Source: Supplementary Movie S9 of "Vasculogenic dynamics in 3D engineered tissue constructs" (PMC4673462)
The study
The authors seed human umbilical vein endothelial cells (HUVECs) together with human dermal fibroblasts, in fibrin, on macroporous PLLA/PLGA scaffolds, and use live confocal imaging and image analysis to follow endothelial morphology in these 3D constructs.

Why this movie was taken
It is part of a test of the VEGFR2 tyrosine kinase inhibitor SU5416 (Semaxanib, 20 µM in the medium) on older constructs. A 14-day-old construct is filmed first in normal medium; the inhibitor is added after about 48 h, and the text "Inhibitor added" appears in the frames. Green is most likely GFP in the HUVECs; fibroblasts are not evidently labelled. Single panel, each frame a 2D projection of a confocal z-stack. Stacks were taken at 1 frame per hour; the file repeats many frames. Acquisition was halted for medium changes and the z-stack redefined, so position or focus may jump. No clock or scale bar is visible in the two frames checked; total duration is unsure (the related figure covers 85 h).

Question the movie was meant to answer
How does the endothelial network in a 14-day-old construct behave over time before and after VEGFR2 inhibition?

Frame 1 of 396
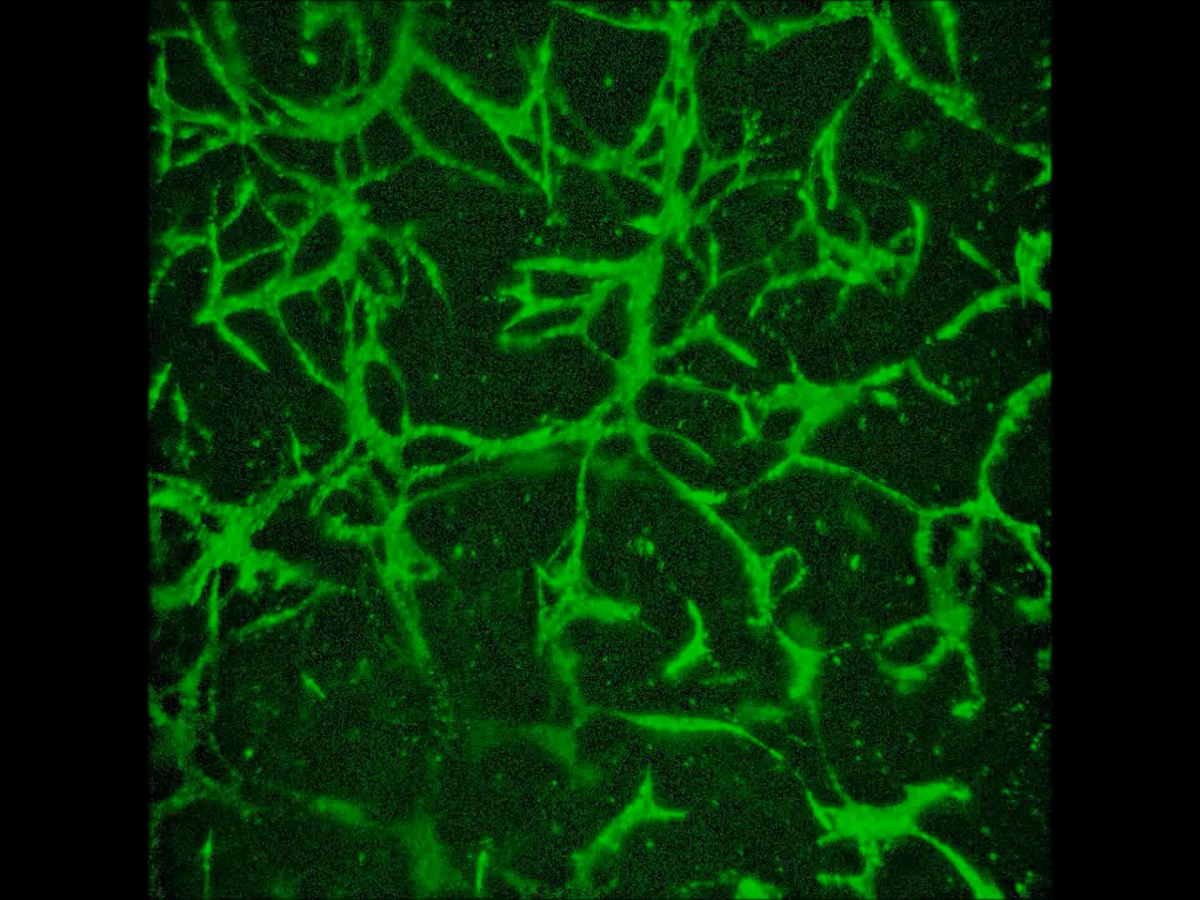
The HUVECs, most likely seen through their GFP, have by day 14 assembled into a branched, partly interconnected network: thick multicellular cords meet at broad nodes, and thinner branches bridge between them or close into small loops. The dermal fibroblasts sharing the fibrin are unlabelled, so the dark spaces between cords are not empty. In comparable co-cultures, fibroblasts supply VEGF and other growth factors, lay down matrix and can take on pericyte-like roles. VEGF acting on VEGFR2 drives endothelial survival, migration and sprouting through PI3K/Akt, ERK and related pathways, and SU5416 blocks the receptor's kinase activity. The experiment will ask whether a network this old still needs that signal to hold its shape or keep remodelling.

For now the construct is in normal medium, and the network looks established but unfinished. Tapered, blind-ended branches project from the trunks and could be sprouts advancing or branches retracting; one frame cannot tell which. Several short segments and star-shaped clusters appear separate, though they may connect outside the imaged depth. Scattered bright specks are probably cell debris or fragments, suggesting some earlier loss of cells. Broad curved cords probably follow the scaffold's pore walls. Whether any cords have lumens cannot be judged from this projection.

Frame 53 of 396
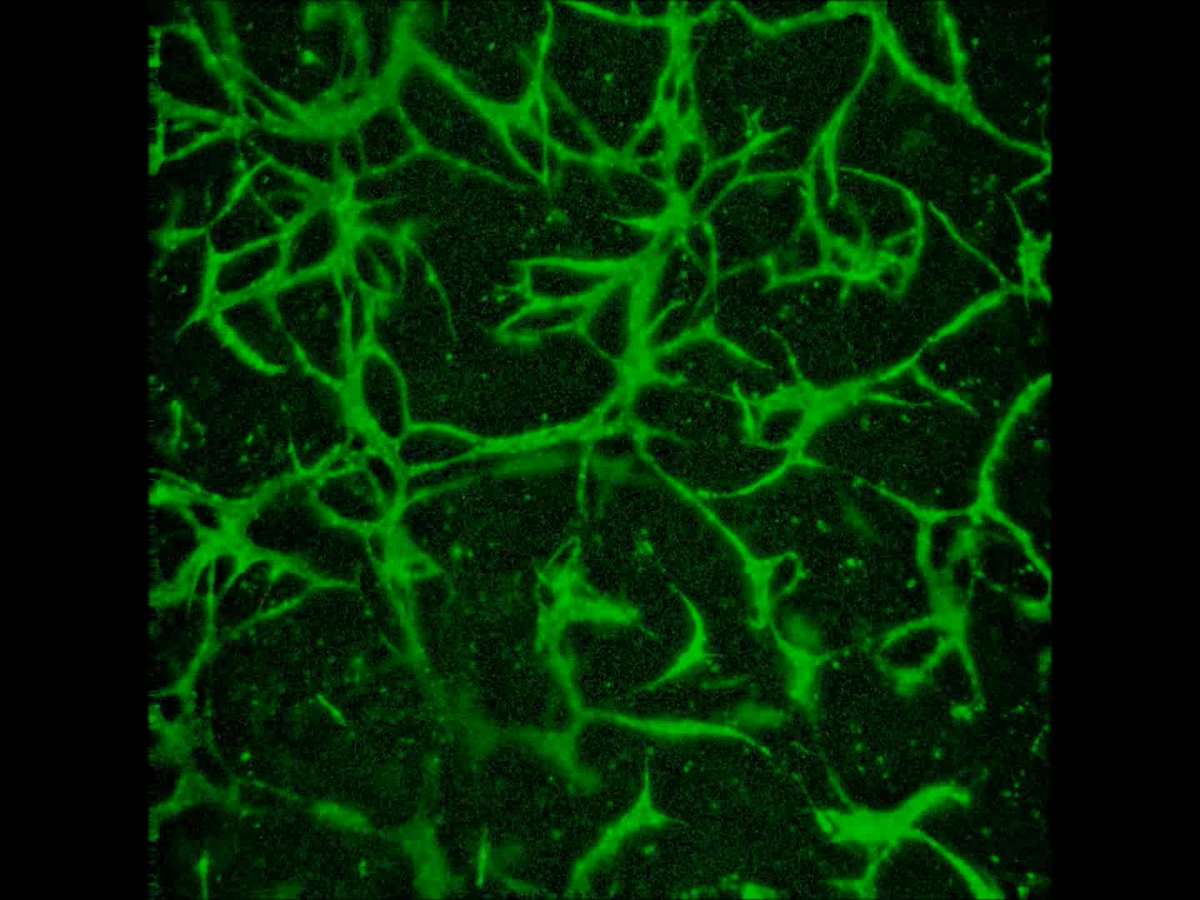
The HUVEC network is remodelling at its edges while its trunks and main nodes stay in place, which answers the earlier question about blind ends: some advance and others retract. Near the right edge, an isolated segment elongated and now appears to meet the neighbouring cord, and the arch beside it has filled into a nearly continuous loop. A sprout from the upper-left node lengthened into a fine taper, and the isolated crescent-shaped endothelial segment drew out thin processes at both ends.

Elsewhere connections are being lost: the branch from the central junction down to the cluster below has thinned and separated, and the side branch reaching toward the star-shaped node has shortened to a stub. Cells probably migrate or pull back into the trunks rather than die in place, though movement out of the imaged depth could mimic a break. With no inhibitor label yet, both growth and pruning belong to the baseline, presumably under ongoing VEGF signalling, so later regression must exceed this turnover.

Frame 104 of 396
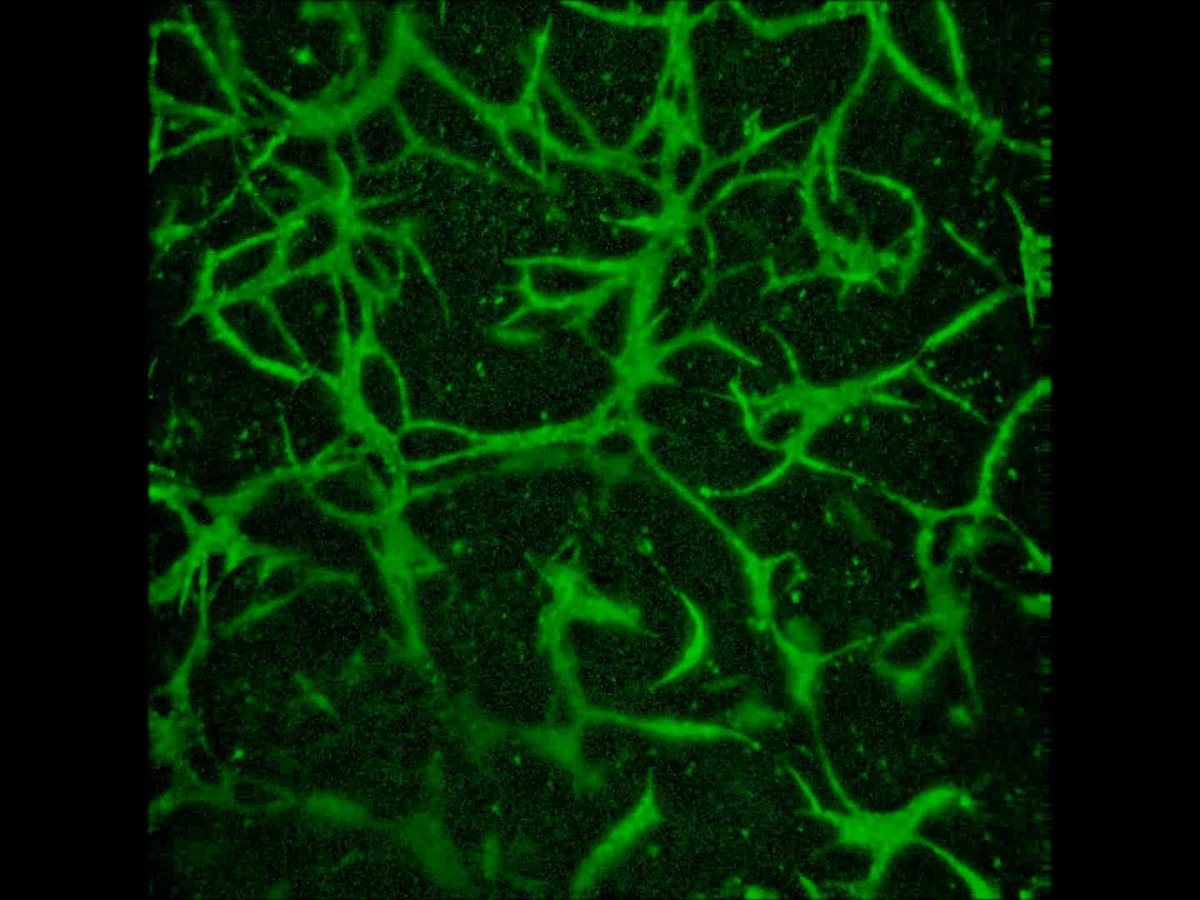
The HUVECs are still joining branches in normal medium, and the clearest event is an apparent anastomosis. The blind-ended curved branch left of the main trunk advanced until it met the thin bridge beside it, about midway through the interval, and the contact has held since, closing a new loop. Probably its leading cells found the neighbour by filopodia and sealed the contact with VE-cadherin junctions, though the movie cannot show whether lumens joined.

On the right, the star-shaped node's contact with the cord above thickened early, then drew out to a fine thread, so that bridge is already unstable. Farther down, fine processes now link nodes that had been only partly connected, bringing separate clusters into the network.

Pruning continues: the already broken branch below the central junction lost its remaining stub early on, and the isolated crescent and the spindle below it withdrew side processes, becoming smoother. The trunks again held. With no inhibitor label yet, this 14-day network still forms connections as well as losing them, giving a baseline for testing VEGFR2 dependence.

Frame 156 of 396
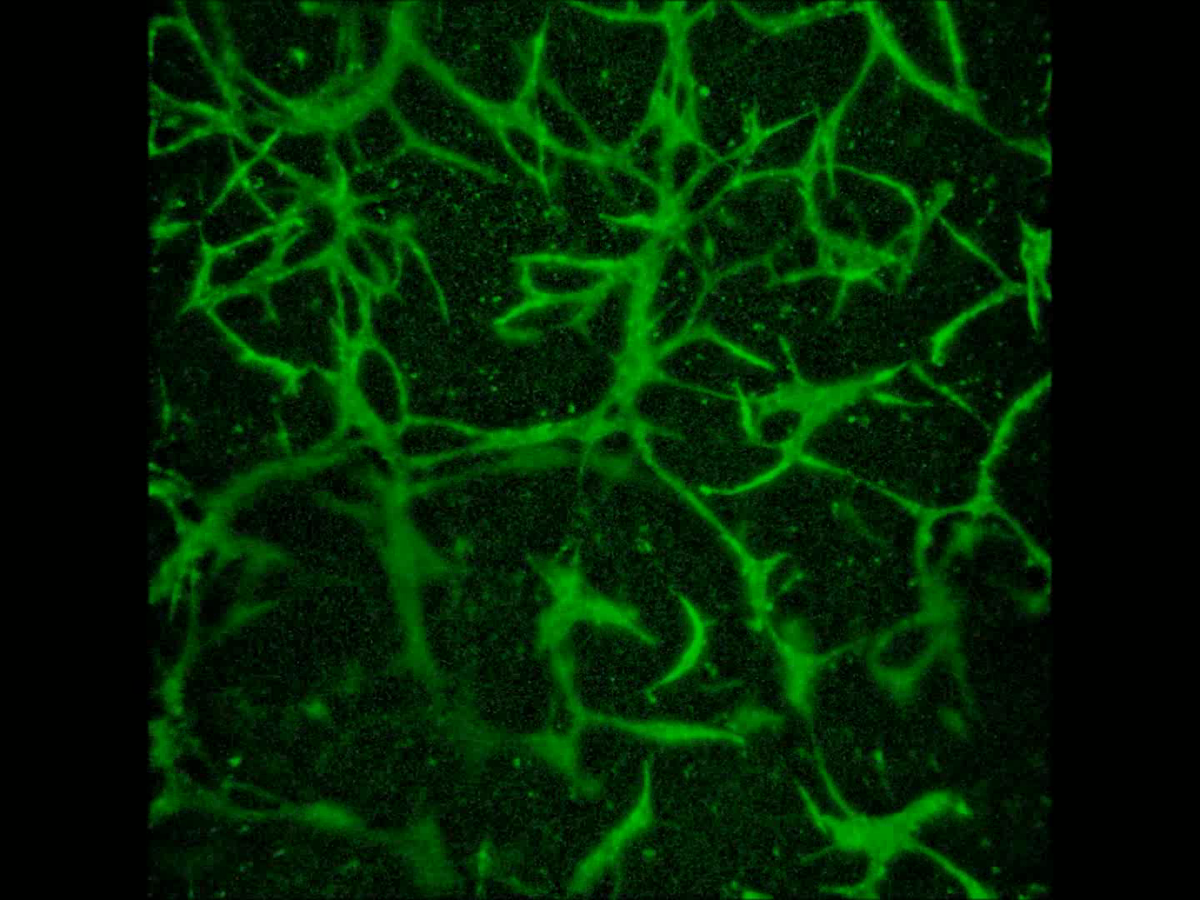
A single HUVEC, or a very small group, changes place in the network, the clearest event of this interval. A compact labelled body perched on the cord at the upper right crawled off it on a trailing process, let go about midway, crossed the open gap, and by the end touched the outer side of the looped cluster's arch. The trip from release to contact took four or five stacks, roughly as many hours. Endothelial cells can therefore leave one cord and reach another as migrating units, besides extending and retracting branches; a difference in depth could still separate body and arch.

Some bridges prove short-lived. Around the middle of the interval, the thread joining the star-shaped node to the upper neighbouring cord broke, and the cord's end thickened into a blunt knob. Beside the left trunk, an inner strand withdrew to a stub and opened a loop, while the curved branch outside it thinned. Actomyosin contraction and weakened adhesion probably draw the cells back, since no burst of fragments marks either break.

Meanwhile, the central trunk extended a fine process to the star-shaped node, and thin processes higher up now appear to link the trunk with the looped cluster. The trunks hold; softer outlines at lower left may partly reflect changed depth. No inhibitor label is visible, so this turnover still belongs to the baseline.

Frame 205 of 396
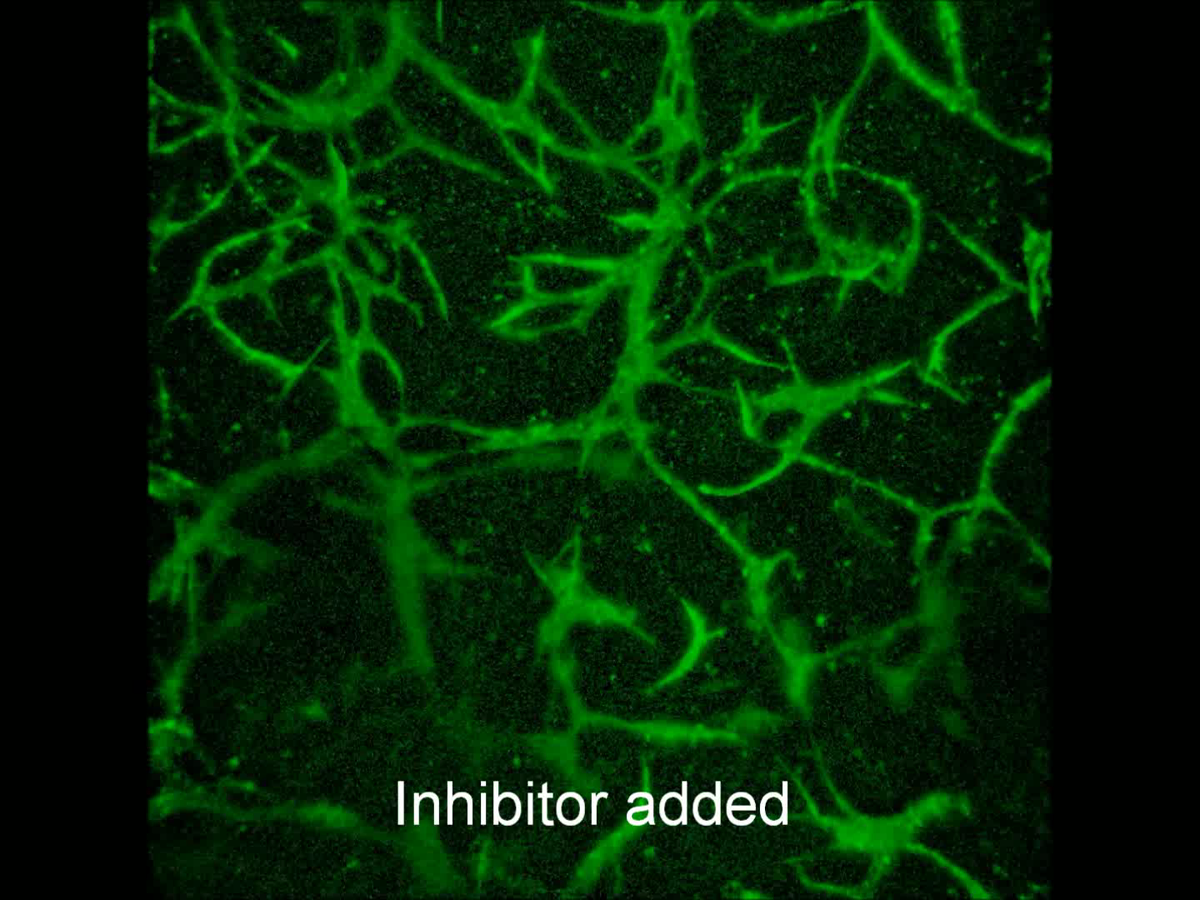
The HUVEC network enters VEGFR2 inhibition with its trunks and nodes intact: "Inhibitor added" appears only late in this interval, after about 45 hourly stacks of baseline, so most changes here still belong to normal medium. Before it, the cell that had crossed from the upper-right cord flattened along the looped cluster's arch and became indistinguishable from it, leaving a smooth, rounded arch. The cluster has probably incorporated the newcomer, though overlap at different depths could look the same.

The thinned curved branch beside the left trunk sent a straight spike across its tip, and around the label its remaining contact with the trunk opened, leaving it free. Just after the label, cells below the central junction pulled back a fine process that had reached the cluster beneath. Yet the isolated crescent pushed out a new side process, and the cluster keeps its slender upper projections. Endothelial cells can therefore still protrude early in treatment.

SU5416 should act on the receptor kinase quickly, but drug penetration and loss of downstream survival signals may take longer. These losses resemble earlier pruning, so they cannot yet be credited to the inhibitor.

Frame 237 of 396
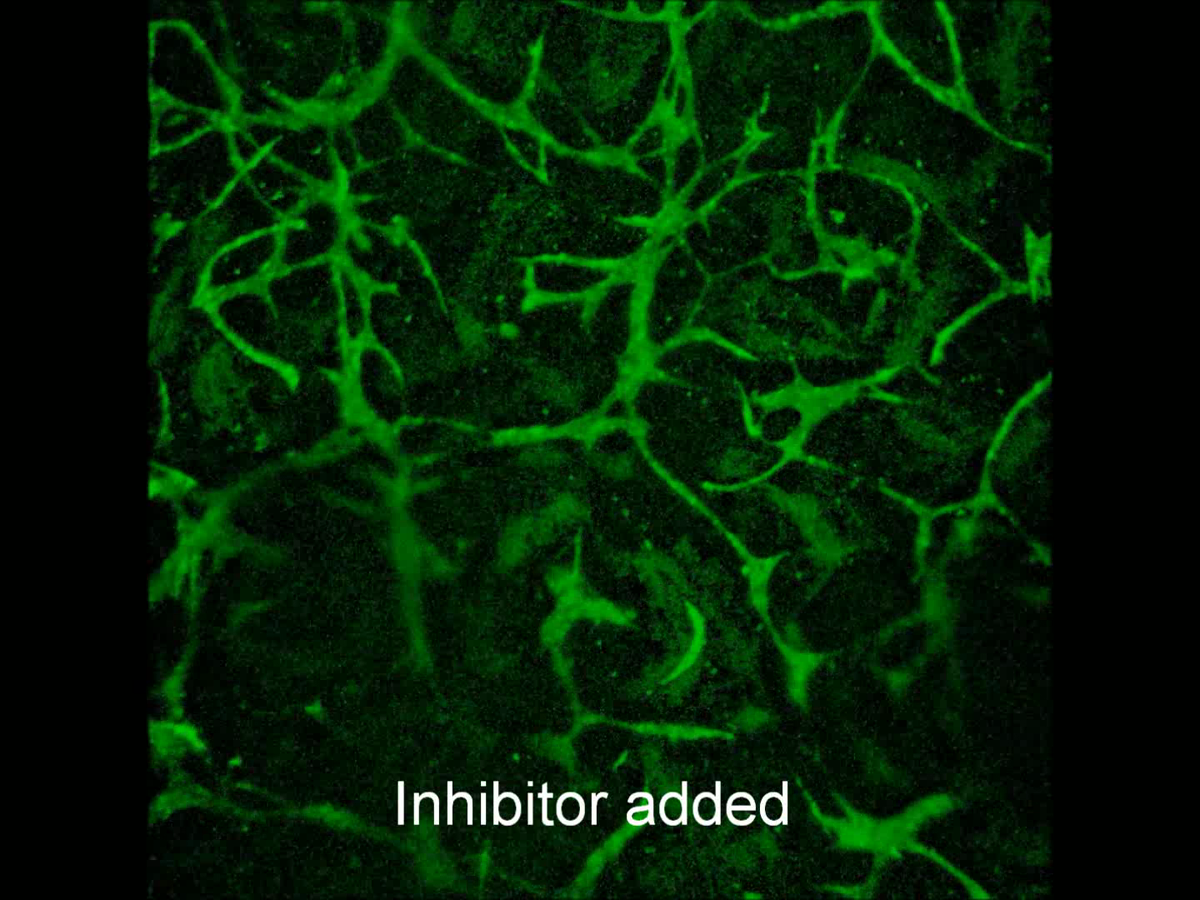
The balance of HUVEC remodelling now leans toward pruning under VEGFR2 inhibition, with slender processes lost first. The bridge from the star-shaped node to its lower-right neighbour thinned, then parted, and the central trunk's fine process toward that node shrank to a stub. The curved branch left of the left trunk, already free, withdrew its spike and rounded to a blunt end, while the thin arc on the trunk's other side came away from the bridge below. Of the two strands by which the bridge joined the left trunk, the lower faded and the upper became a faint, interrupted thread. The tip of the central trunk's lower-left side branch pinched off as a small rounded body. The isolated crescent withdrew its new side process, and the cluster below the central junction lost one upper projection.

Reduced VEGFR2 signalling to Rac, Akt and ERK probably weakens protrusion and adhesion, leaving contractility to pull processes back. Trunks persist, perhaps protected by more junctions, matrix and fibroblast-derived signals. Outgrowth has not ceased: late on, the small upper star appears joined to the central trunk.

Grainy, diffuse signal also emerges between cords within a few stacks of the label. It is probably inhibitor fluorescence held by fibroblasts or matrix, because in the paper's companion movie of two constructs the background rises only in the half given inhibitor. It is not new endothelium.

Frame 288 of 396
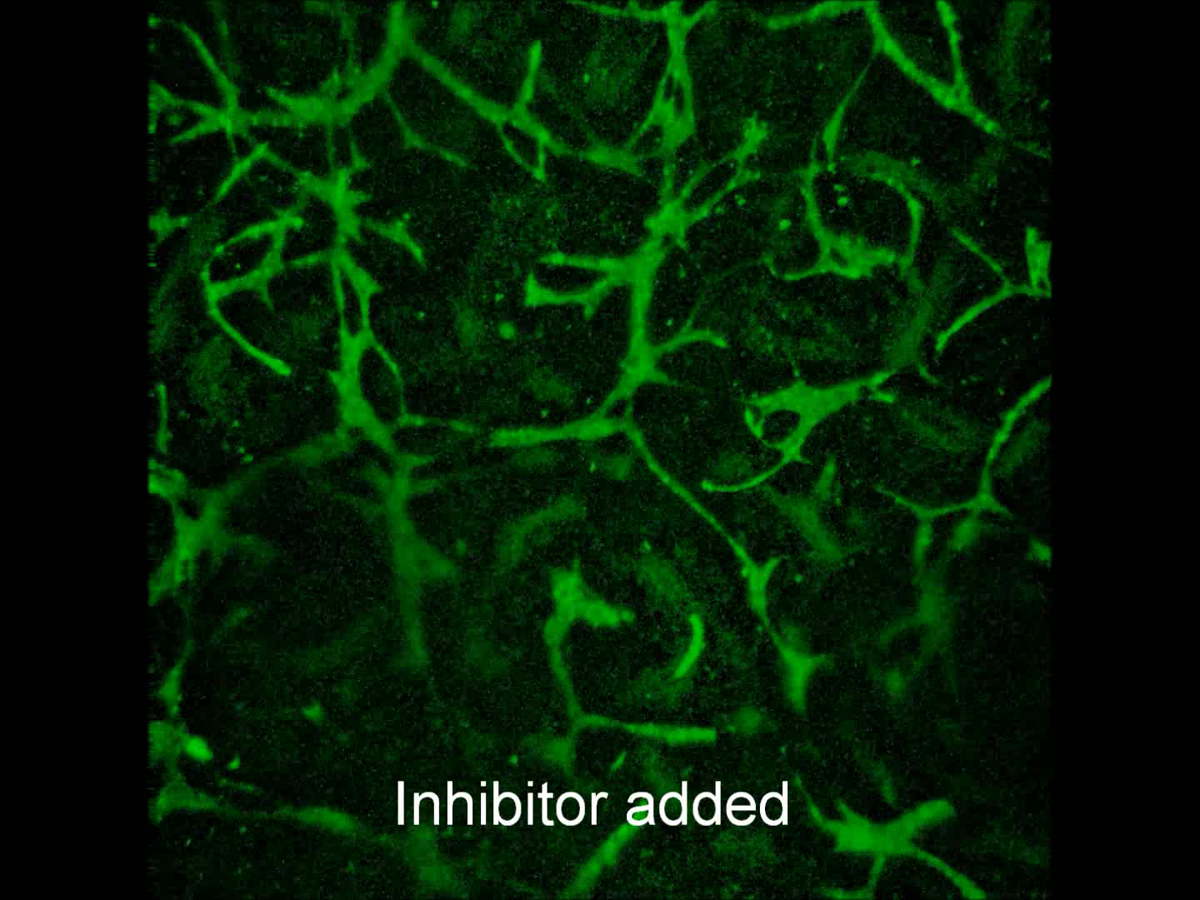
HUVEC losses now outnumber gains under VEGFR2 inhibition, and the network is losing its slender connections rather than dissolving. Its visible length falls by about a sixth over these 12 or so hourly stacks. The arch linking the central trunk to the looped cluster on its right gave way in the second half of the interval, and the fine branched strand below it faded to a trace, leaving that cluster largely cut off. The trunk's lower side branch and a side branch of the left trunk shortened. Late on, the cluster below the central junction withdrew most of its upper projection and the crescent shrank further.

Low VEGFR2 signalling probably leaves retracting cells less able to rebuild protrusions, yet movement and contact formation go on. The star-shaped node's left arm curled down to its lower arm, closing a small loop, and the thin arc on the right of the left trunk rejoined the bridge below. Late on, a compact labelled body, probably an endothelial cell, slipped out from beneath the star-shaped node and now lies free in the gap below it.

Trunks persist without widespread fragmentation, favouring retraction over mass death, although a bright rounded body at lower left could be a dying cell. Without an untreated control, ageing or phototoxicity may contribute.

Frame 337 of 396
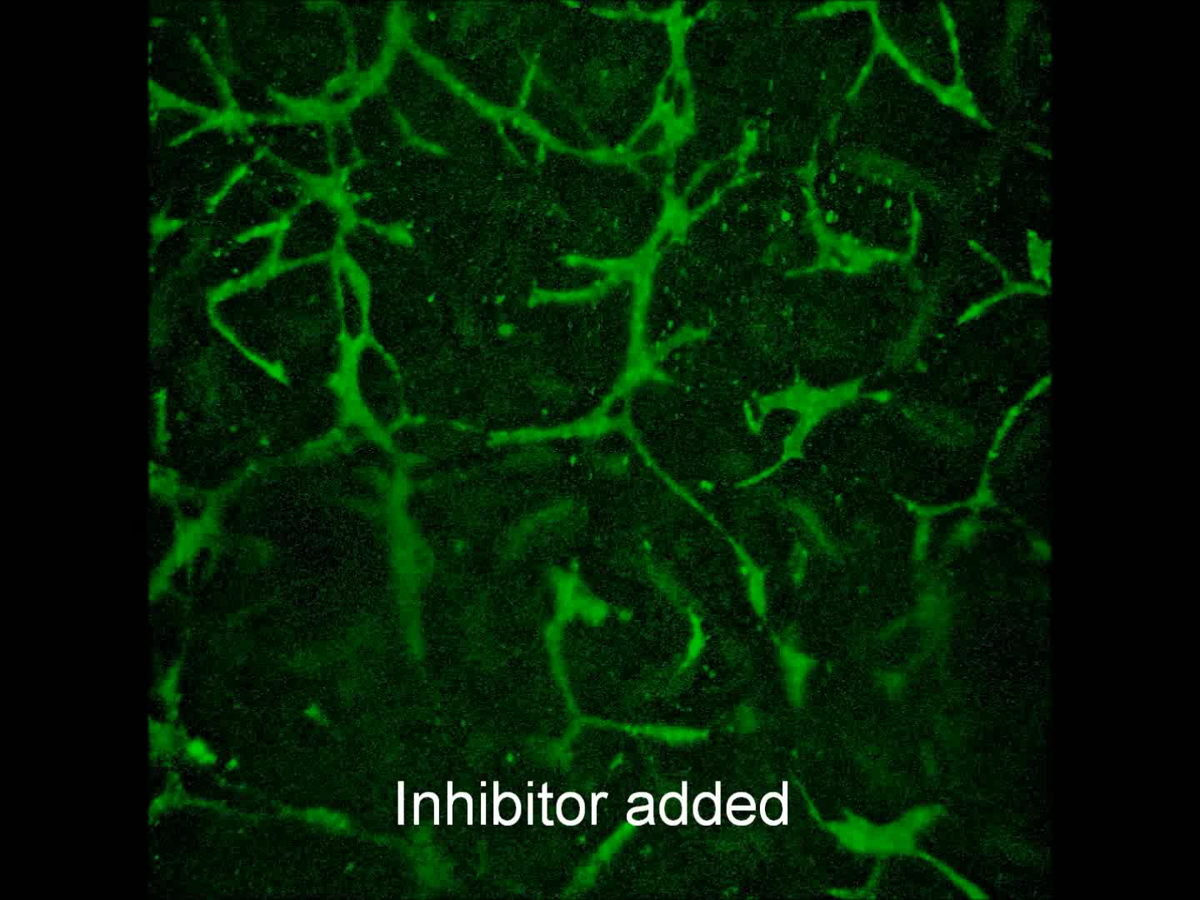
The HUVEC network is still regressing under VEGFR2 inhibition, losing nearly another fifth of its visible length, and some processes now break into beads as well as retracting. Early on, the star-shaped node's long lower arm pulled back and left a bright speck where its tip had been; later its newly closed loop reopened, so that contact was short-lived. The looped cluster lost most of its upper arch, and its strand toward the cord above thinned into separated beads. On the left, the loop's upper arch disappeared, and a side branch of the upper trunk was cut off as an isolated segment. The central trunk's side arms shortened, while the cord descending from its junction thinned and seems to have parted near its lower node.

Specks gather around the failing looped cluster, but across the field they are no more numerous than before treatment, so mass cell death is not evident. Retracting processes probably tear at their adhesions, and some cells may be undergoing apoptosis as Akt survival signalling falls; without a death marker these cannot be separated.

Not all motility is lost: the compact body that left the star-shaped node crossed the gap beside the descending cord, now nearing its lower node. Trunks and main nodes still hold, while sustained outgrowth is hardly visible, which suggests that new branching depends on VEGFR2 more than the established cords do.

